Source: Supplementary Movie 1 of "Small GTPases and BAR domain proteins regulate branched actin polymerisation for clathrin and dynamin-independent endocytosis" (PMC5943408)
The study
The authors image single endocytic events at the surface of cultured cells by TIRF microscopy and ask which proteins are present where vesicles carrying a GPI-anchored cargo form.

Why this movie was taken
It is a representative recording of their pH pulsing assay. AGS cells (human gastric line) co-express SecGFP-GPI, a pH-sensitive GFP on a GPI anchor, and mCherry-ARF1, a tagged small GTPase. No inhibitor or knockdown is described. Buffer alternates between pH 7 and pH 5 every 3 s at 30 °C. At pH 5, SecGFP exposed at the cell surface is quenched, while SecGFP sealed in a newly formed vesicle stays fluorescent. Three greyscale movies are stitched side by side: SecGFP-GPI at pH 7 (left), SecGFP-GPI at pH 5 (middle), mCherry-ARF1 (right; images from both pH 5 and pH 7). Yellow circles are added by the authors where a new event is detected. The clock (min:s) runs from 00:00 to 03:54 over 40 frames, about 6 s apart. Scale bar 10 µm.

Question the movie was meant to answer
When and where do new cargo-containing vesicles appear, and what does the ARF1 signal do at those places over time?

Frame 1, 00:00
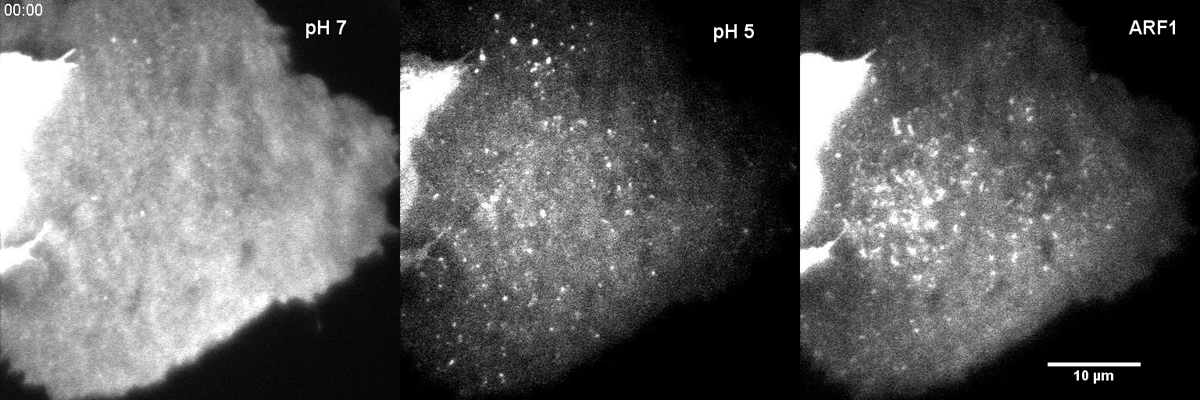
The cell is displaying its GPI-anchored cargo across the adherent membrane while holding some of it in closed compartments beneath. SecGFP-GPI is tethered by lipid to the outer leaflet, so it has no cytosolic tail for clathrin adaptors to grip. In other cells, much of such cargo enters through small tubulovesicular carriers of the CLIC/GEEC pathway, which needs ARF1, its activator GBF1 and CDC42. ARF1 binds membrane when GTP-loaded and returns to the cytosol after hydrolysis; it also works at the Golgi, so an ARF1 spot alone does not mark endocytosis.

The acid pulses test whether cargo has been cut off from the outside. At pH 7, SecGFP forms a nearly continuous sheet across the cell's footprint, with few spots standing out. At pH 5 that sheet is largely quenched, leaving scattered puncta and a dim haze, probably incomplete quenching plus deeper internal signal. These puncta are protected cargo, but with no earlier pulse to compare, their age is unknown, and no event is circled yet. mCherry-ARF1 combines a diffuse pool with spots and short clusters, densest centrally toward the very bright neighbouring cell; some are probably Golgi or endosomal membranes within the evanescent field. The test is whether ARF1 gathers where new protected puncta appear.

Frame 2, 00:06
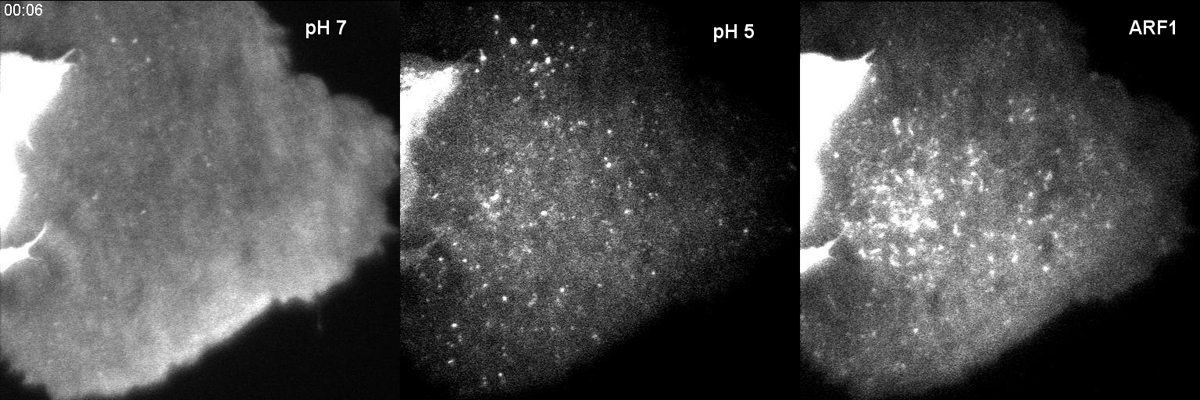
The cell keeps most of its protected cargo in the same places through another acid pulse, so these are probably compartments sealed before this interval. The cluster of pH 5 puncta beyond the neighbour's upper corner and many scattered central ones reappear with little movement, and no new event is circled.

At pH 7 the surface SecGFP-GPI dims beneath the cell's centre but stays brighter along the free margin. Endocytosis could hardly remove that much cargo in 6 s. More likely, acid lingers in the narrow cleft under the adherent membrane and neutral buffer reaches the middle last, leaving surface SecGFP there partly quenched; bleaching or a small focus change could contribute.

ARF1 keeps its dense central patch, while individual spots and short curved elements change shape or brightness. That fits mobile Golgi or endosomal membranes exchanging ARF1 with the cytosol, but without a new vesicle it cannot yet be linked to uptake.

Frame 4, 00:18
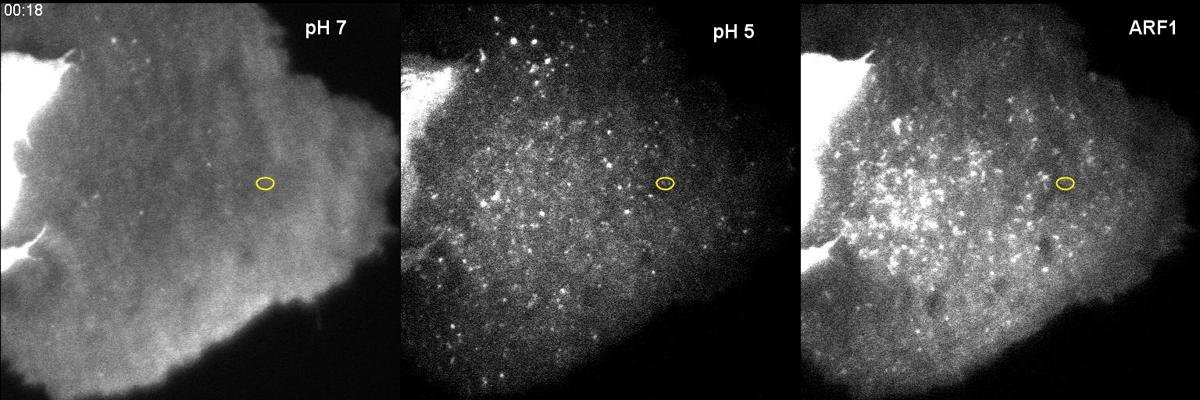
The cell has now probably sealed a small packet of surface cargo into a new carrier, the first event the authors circle. It lies between the dense central ARF1 patch and the free margin, where a faint SecGFP spot survives pH 5. If it formed here, its neck closed between successive acid pulses, about 6 s apart; a deeper vesicle moving into the evanescent field could look similar. The surrounding membrane shows no bright cargo patch at pH 7, so the packet is probably small and not strongly enriched over the surface pool.

ARF1 does not form a distinct spot inside the circle, although several lie just toward the cell centre. Recruitment could be weak, brief, already over or yet to come, so one time point cannot settle it.

The older protected compartments mostly persist. Surface SecGFP-GPI now dims at the margin too, so bleaching probably contributes more than my earlier cleft explanation allowed.

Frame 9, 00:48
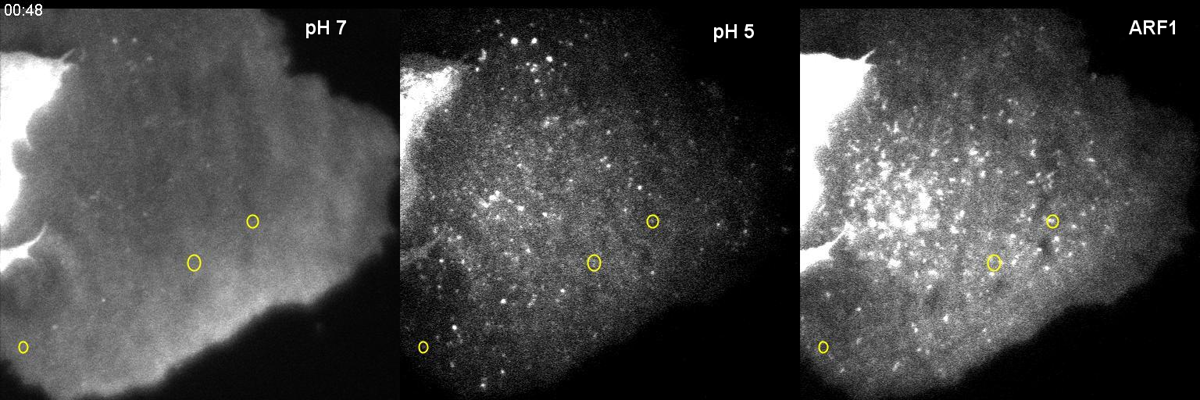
The cell keeps pinching off cargo in small, scattered packets: the authors circle eight new events over the five pulse cycles since the last note, from none to three per cycle. They arise near the neighbouring cell, under the middle of the footprint and toward the free margin. Each leaves at most a faint SecGFP-GPI spot at pH 5 and no bright cargo patch at pH 7, so these carriers probably form from ordinary surface membrane rather than fixed, cargo-rich platforms. A brighter protected spot also appears between centre and margin at 00:24 with ARF1 beside it, but is not circled; it may be an endosome arriving from deeper.

ARF1 timing differs between sites. Of the three newest, the one nearest the free margin has almost no ARF1 until 00:36; a spot appears beside it at 00:42 and overlaps it at 00:48. That rise fits recruitment around closure, or an ARF1-bearing compartment moving in. The central one touches an ARF1 spot present since 00:24, and the one in the far lower lobe has none. At the upper 00:30 site, faint cargo and ARF1 spots both precede the circle, so that compartment may be older.

Surface SecGFP-GPI dims by only about a tenth after 00:18, and so few small packets could not remove even that.

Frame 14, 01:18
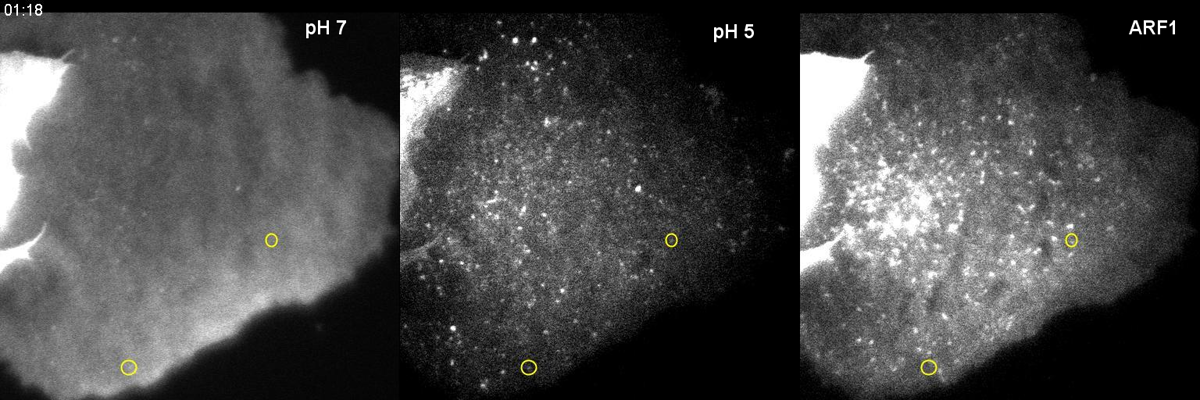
The cell keeps sealing cargo at a fairly steady pace: the authors circle nine new events over these five pulse cycles, one to three per cycle, against eight in the previous five. Two of these events and the earlier one nearest the free margin lie close together but do not overlap. This could be a locally active patch of membrane, though so few events could cluster by chance.

ARF1 signal lies within or against the circle at several sites, most clearly at 01:12 near the central patch's lower edge. A bright ARF1 cluster had already sat there for several cycles, however, so this overlap does not show recruitment timed to closure. The newest event nearest the free margin has a weak spot at its rim, while the one in the lower lobe has none distinct. ARF1 may be brief or dim there, or not needed. At the marginal 00:48 site the ARF1 spot peaks around 01:00 and is still there at 01:18, although its cargo spot has gone; ARF1 therefore outlasts the visible carrier.

One uncircled SecGFP-GPI spot between centre and margin brightens at both pH values by 01:18. A spot was already there, so it is probably an older compartment gaining cargo by fusion or moving closer to the coverslip. Surface SecGFP-GPI hardly dims over this interval, arguing against steady bleaching as the main cause of the earlier loss.

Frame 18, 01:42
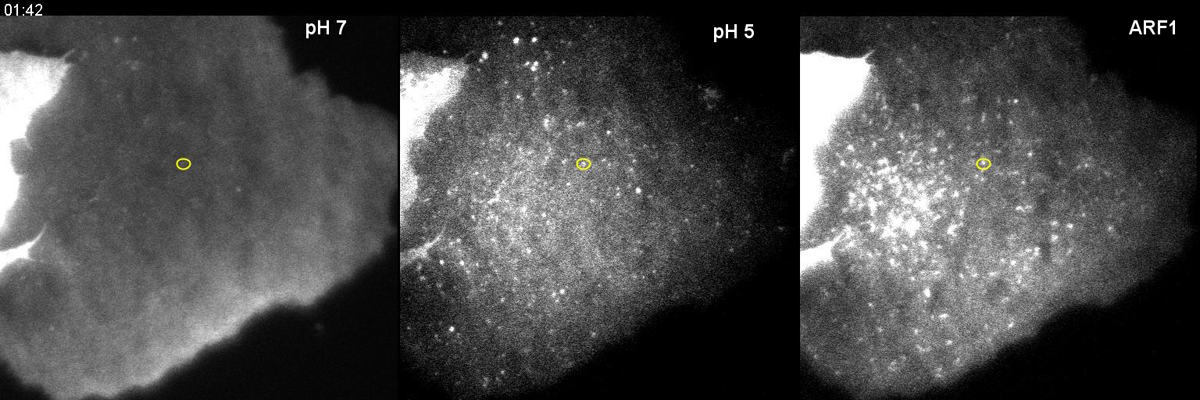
The cell keeps sealing cargo into small carriers, with five new circled events over four pulse cycles: two at 01:24, none at 01:30, two at 01:36 and one now. The newest, beyond the central patch's upper edge, has a compact protected SecGFP-GPI spot that is among the brightest so far and jumps about fivefold above the preceding pulses. An ARF1 spot lies inside the same circle. ARF1 spots were already at or beside this site from 01:24, about three cycles before the cargo appeared, so ARF1 was nearby before closure. The area is crowded, and the same sequence could arise from passing ARF1-bearing endosomes. At the event against the neighbour, an elongated ARF1 structure lies close by, but glare prevents a firm reading.

At 01:42 haze rises under the cell's middle at pH 5 and the neighbour brightens, while both look dimmer at pH 7. Buffer exchange was probably incomplete in both directions, so this is not mass uptake. A short branched compartment near the centre stays protected, probably a tubular endosome.

The uncircled spot that brightened by 01:18 dims back toward its earlier level but remains, which fits movement within the evanescent field.

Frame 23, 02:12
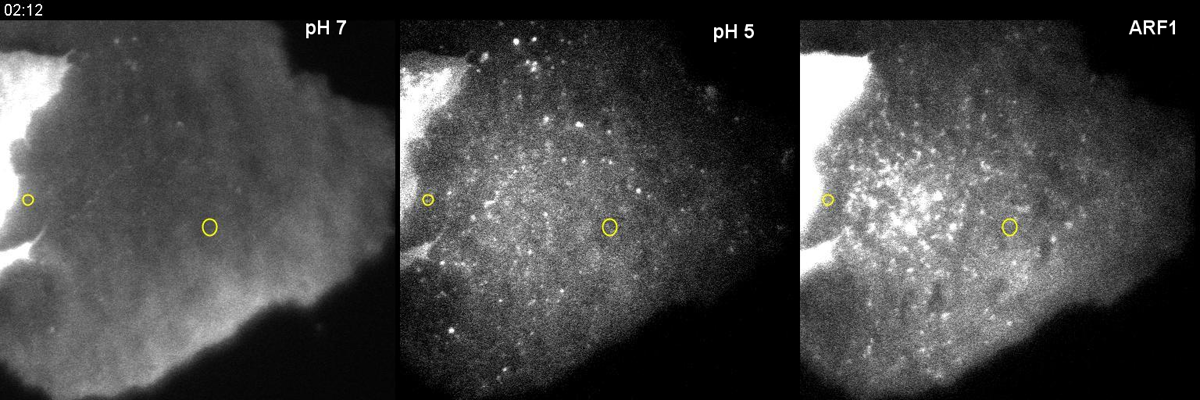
The cell keeps sealing small cargo packets without slowing, with seven new circled events over five pulse cycles, one or two per cycle, spread from the neighbour's edge to the free margin. Two of them fall almost on earlier circles: the upper 01:54 event lies about 0.1 µm from the 00:30 site, and the 02:12 event by the neighbour about 0.5 µm from one at 01:36. These could be reused sites or returning vesicles, but two such pairs among so many events can arise by chance.

ARF1 again differs between sites. A bright spot abuts the 02:00 event toward the margin, but it was there well before the circle, so it marks a lasting compartment rather than recruitment. Neither the upper 01:54 event nor the more central 02:12 one contains a distinct spot, and the 02:06 event lies within the dense ARF1 patch, where overlap says little.

The carrier circled at 01:42 is still clear at 01:48, weak at 01:54 and 02:00, then bright again by 02:06. It may have moved in depth, or another vesicle may have arrived.

Central haze at pH 5 stays raised after 01:42, so the buffer-exchange or imaging change has lasted. An elongated protected compartment beyond the central patch brightens by 01:48 and stays bright, uncircled; it probably moved nearer the coverslip or gained cargo. The branched compartment looks shorter and more rod-like, consistent with endosomal remodelling.

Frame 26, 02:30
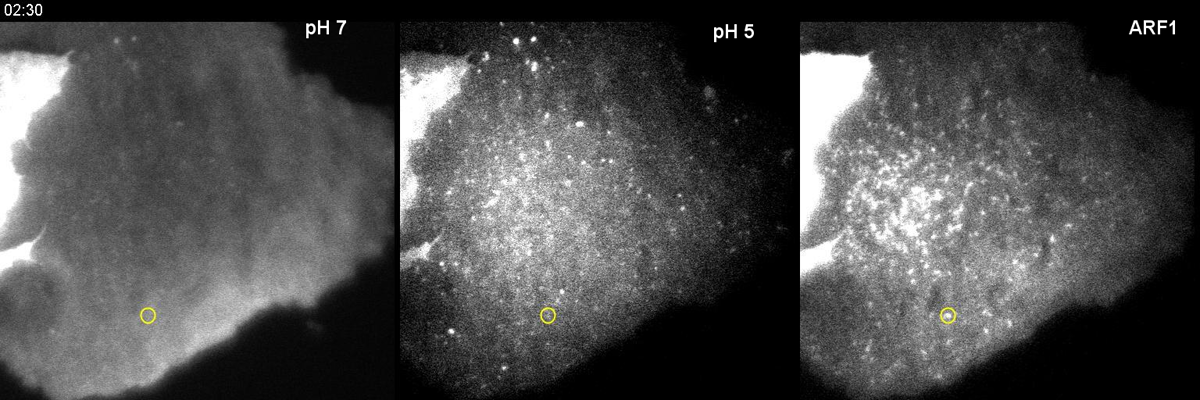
The cell keeps sealing off cargo, with one new circled event in each of three pulse cycles: toward the free margin at 02:18, in the lower lobe at 02:24, and beneath the central patch toward the lower margin now. The newest carrier holds only faint protected SecGFP-GPI, yet a compact, bright ARF1 spot fills its circle, well outside the dense patch. This is the most striking overlap so far, but it is not recruitment from nothing: a bright ARF1 spot has been at or just above this place since early in the movie, including at 02:12, 02:18 and 02:24, and was similarly bright before the cargo appeared. The carrier may have closed beside a lasting ARF1-bearing endosome, or an ARF1-rich membrane may promote uptake there. One event cannot separate these. The other two sites lack a distinct spot inside, so ARF1 remains variable.

The central rod-like compartment looks beaded at 02:24 and longer and slanted by 02:30, so it is probably a flexible tubular endosome rather than one steadily shortening.

At 02:30 haze rises further in the centre at pH 5, with the neighbour also brighter, as at 01:42; incomplete acidification explains this better than a burst of uptake.

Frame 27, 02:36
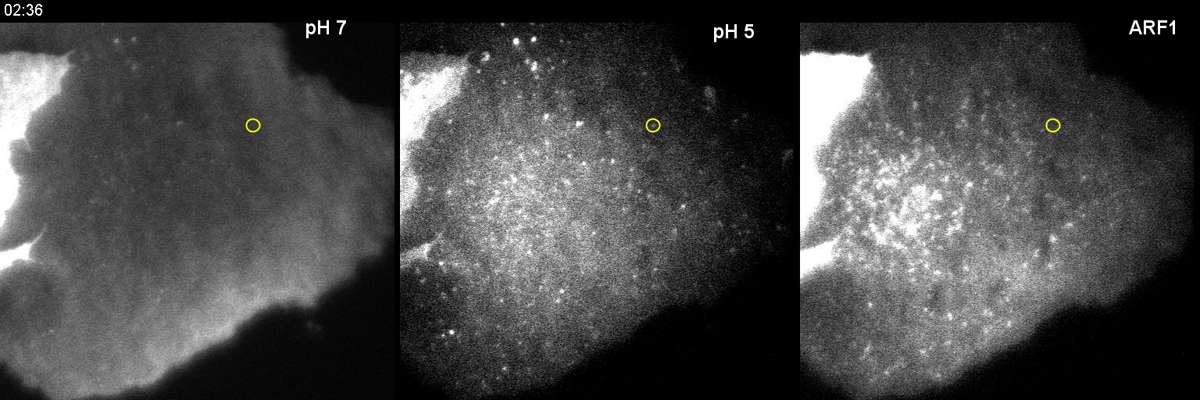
The cell has probably sealed another small cargo packet, this time in the upper part of the footprint toward the free margin, well away from the 02:30 event and the dense ARF1 patch. Only a faint SecGFP-GPI spot survives pH 5 inside the circle, and the pH 7 membrane there shows no cargo-rich patch, again fitting closure from ordinary surface membrane. ARF1 shows no distinct spot within this circle, in contrast to the compact one at 02:30. Because ARF1 can bind and leave membrane within seconds, a brief pulse could be missed or not yet begun; this carrier may also need little ARF1.

At the 02:30 site the protected cargo has already faded into the background, while the ARF1 spot stays in place at much the same brightness. ARF1 therefore outlasts the visible carrier, as expected of a lasting compartment nearby rather than of a coat shed at closure.

Central haze remains at pH 5, so acidification is probably still incomplete. Most older protected compartments stay in place.

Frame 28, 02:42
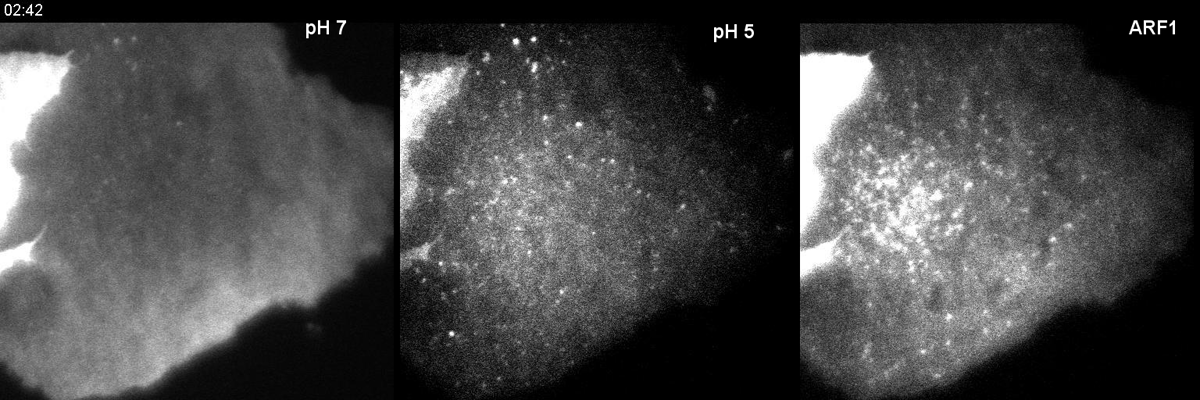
The cell closes no carrier that the authors circle in this cycle. With events running at none to three per cycle, one empty interval is within the normal scatter and does not mean uptake has stopped.

The central pH 5 haze drops sharply and the neighbour dims with it, while the pH 7 sheet recovers, so buffer exchange is more complete again in both directions. Recovery within 6 s, in both cells, supports incomplete acidification over a burst of internalised cargo, although haze is still above its level before 01:42. With less haze, protected compartments that were already there stand out better: the central pair of spots, the slanted tubule beside them and a doublet toward the free margin. Their apparent brightening is therefore probably mostly contrast, not new cargo.

The carrier circled at 02:36 dims by about half but remains just detectable at pH 5, so it has probably moved a little deeper rather than left the field. ARF1 still shows no clear spot there, giving no sign of late recruitment. At the 02:30 site the ARF1 spot remains bright without visible protected cargo.

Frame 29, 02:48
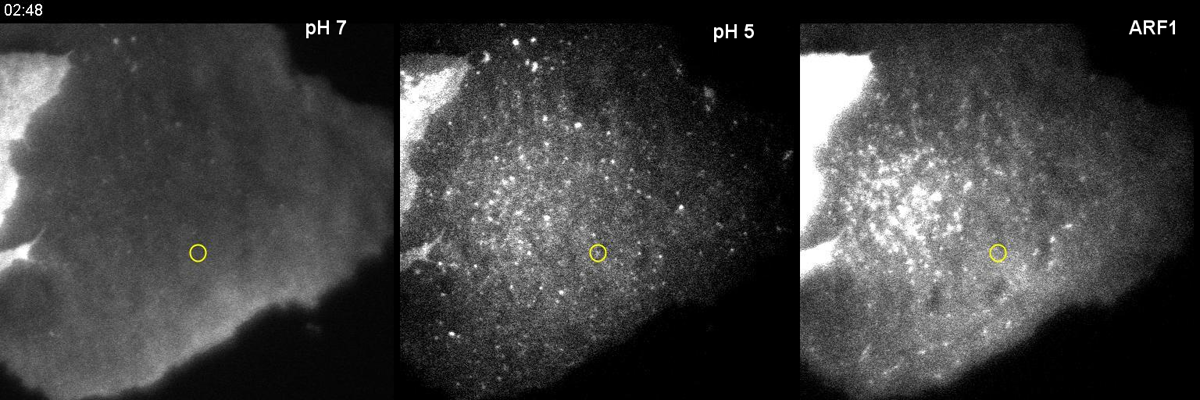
The cell has probably sealed another small carrier after the empty cycle, between the dense ARF1 patch and the lower free margin. A faint SecGFP-GPI spot survives pH 5 inside the circle where none stood out at 02:42, and the pH 7 membrane there again shows no cargo patch. A similar spot was visible at the same place at 02:24, however, so this may be a vesicle coming back into the evanescent field. ARF1 forms no distinct spot within the circle, so recruitment here is too weak, too brief or mistimed to detect, or not needed.

At the 02:30 site the lasting ARF1 spot now falls by roughly half, 18 s after the carrier was circled. The ARF1 patch as a whole does not dim, so this is a local loss, but it comes after the cargo has vanished and is not clearly tied to closure.

Surface SecGFP-GPI drops abruptly at pH 7 in this cell and its neighbour, too suddenly for cargo removal or gradual bleaching; incomplete neutralisation or a change in SecGFP illumination or focus is more likely. Protected puncta also look sharper and more numerous at pH 5, many at old positions, so they do not indicate a burst of uptake.

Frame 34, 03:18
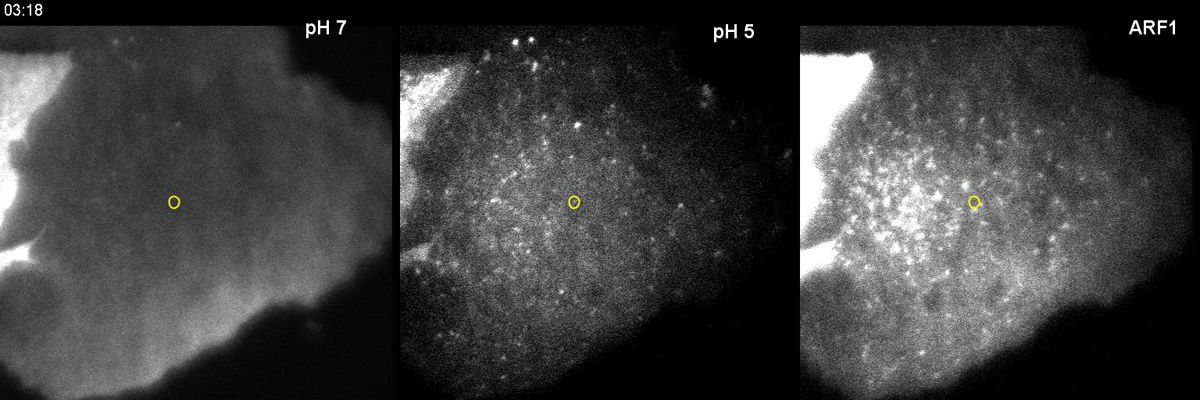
The cell keeps sealing cargo, perhaps a little more slowly: the authors circle five events over five pulse cycles, none at 02:54, one each at 03:00, 03:06 and 03:18, and two at 03:12. They range from the upper footprint to near the lower margin, each with at most faint protected SecGFP-GPI. ARF1 signal touches the newest circle, but at the edge of the dense patch, so chance overlap remains likely. ARF1 brightens modestly at the 03:00 site one pulse after the circle, and the upper 03:06 site shows no distinct spot.

Many protected puncta lose contrast together by 02:54, returning to about their 02:42 level, more likely a focus or background change than simultaneous trafficking. A bright central compartment elongates by 03:00, then shrinks and is nearly lost by 03:18, while slender protected elements appear nearer the neighbour, consistent with tubular endosomes moving or changing shape.

Surface SecGFP-GPI stays dim at pH 7 while ARF1 keeps its overall brightness, so the change at 02:48 has lasted; altered SecGFP illumination, focus or buffer exchange could explain it.

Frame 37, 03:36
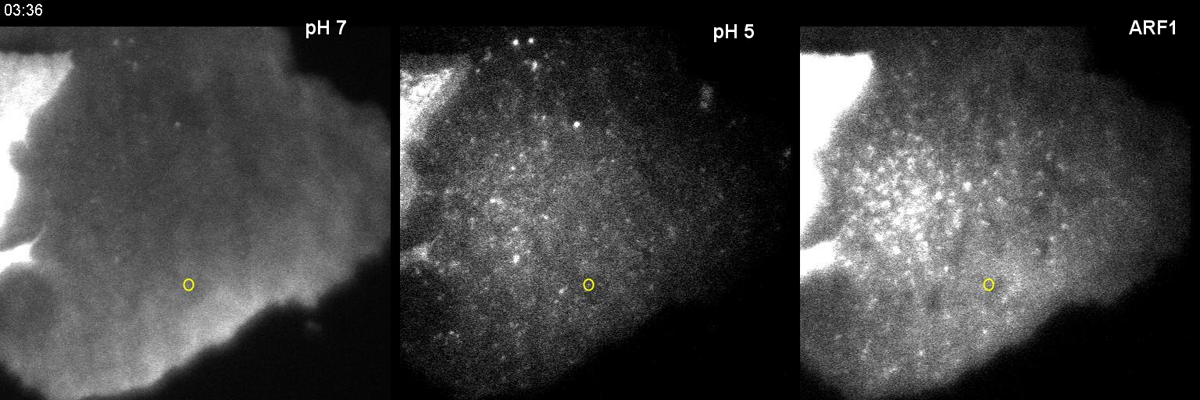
The cell keeps sealing cargo into small carriers, with one new circled event in each of three pulse cycles: close to the 03:18 site at 03:24, beside the pale round area below the neighbour's pointed process at 03:30, and between the centre and the lower margin now. Each shows at most faint protected SecGFP-GPI and no cargo patch at pH 7.

ARF1 forms a bright spot at the rim of the 03:24 circle, but that spot was already there at 03:18 and remains through 03:36. It is therefore more likely a lasting ARF1-bearing compartment, perhaps Golgi or endosome, than recruitment timed to closure, and shows how a single-frame overlap can mislead. The other two sites have no distinct ARF1 spot.

One uncircled compartment below the central patch stands out by 03:30, is brighter at 03:36 and is also faintly visible at pH 7. It probably moved nearer the coverslip or gained cargo by fusion.

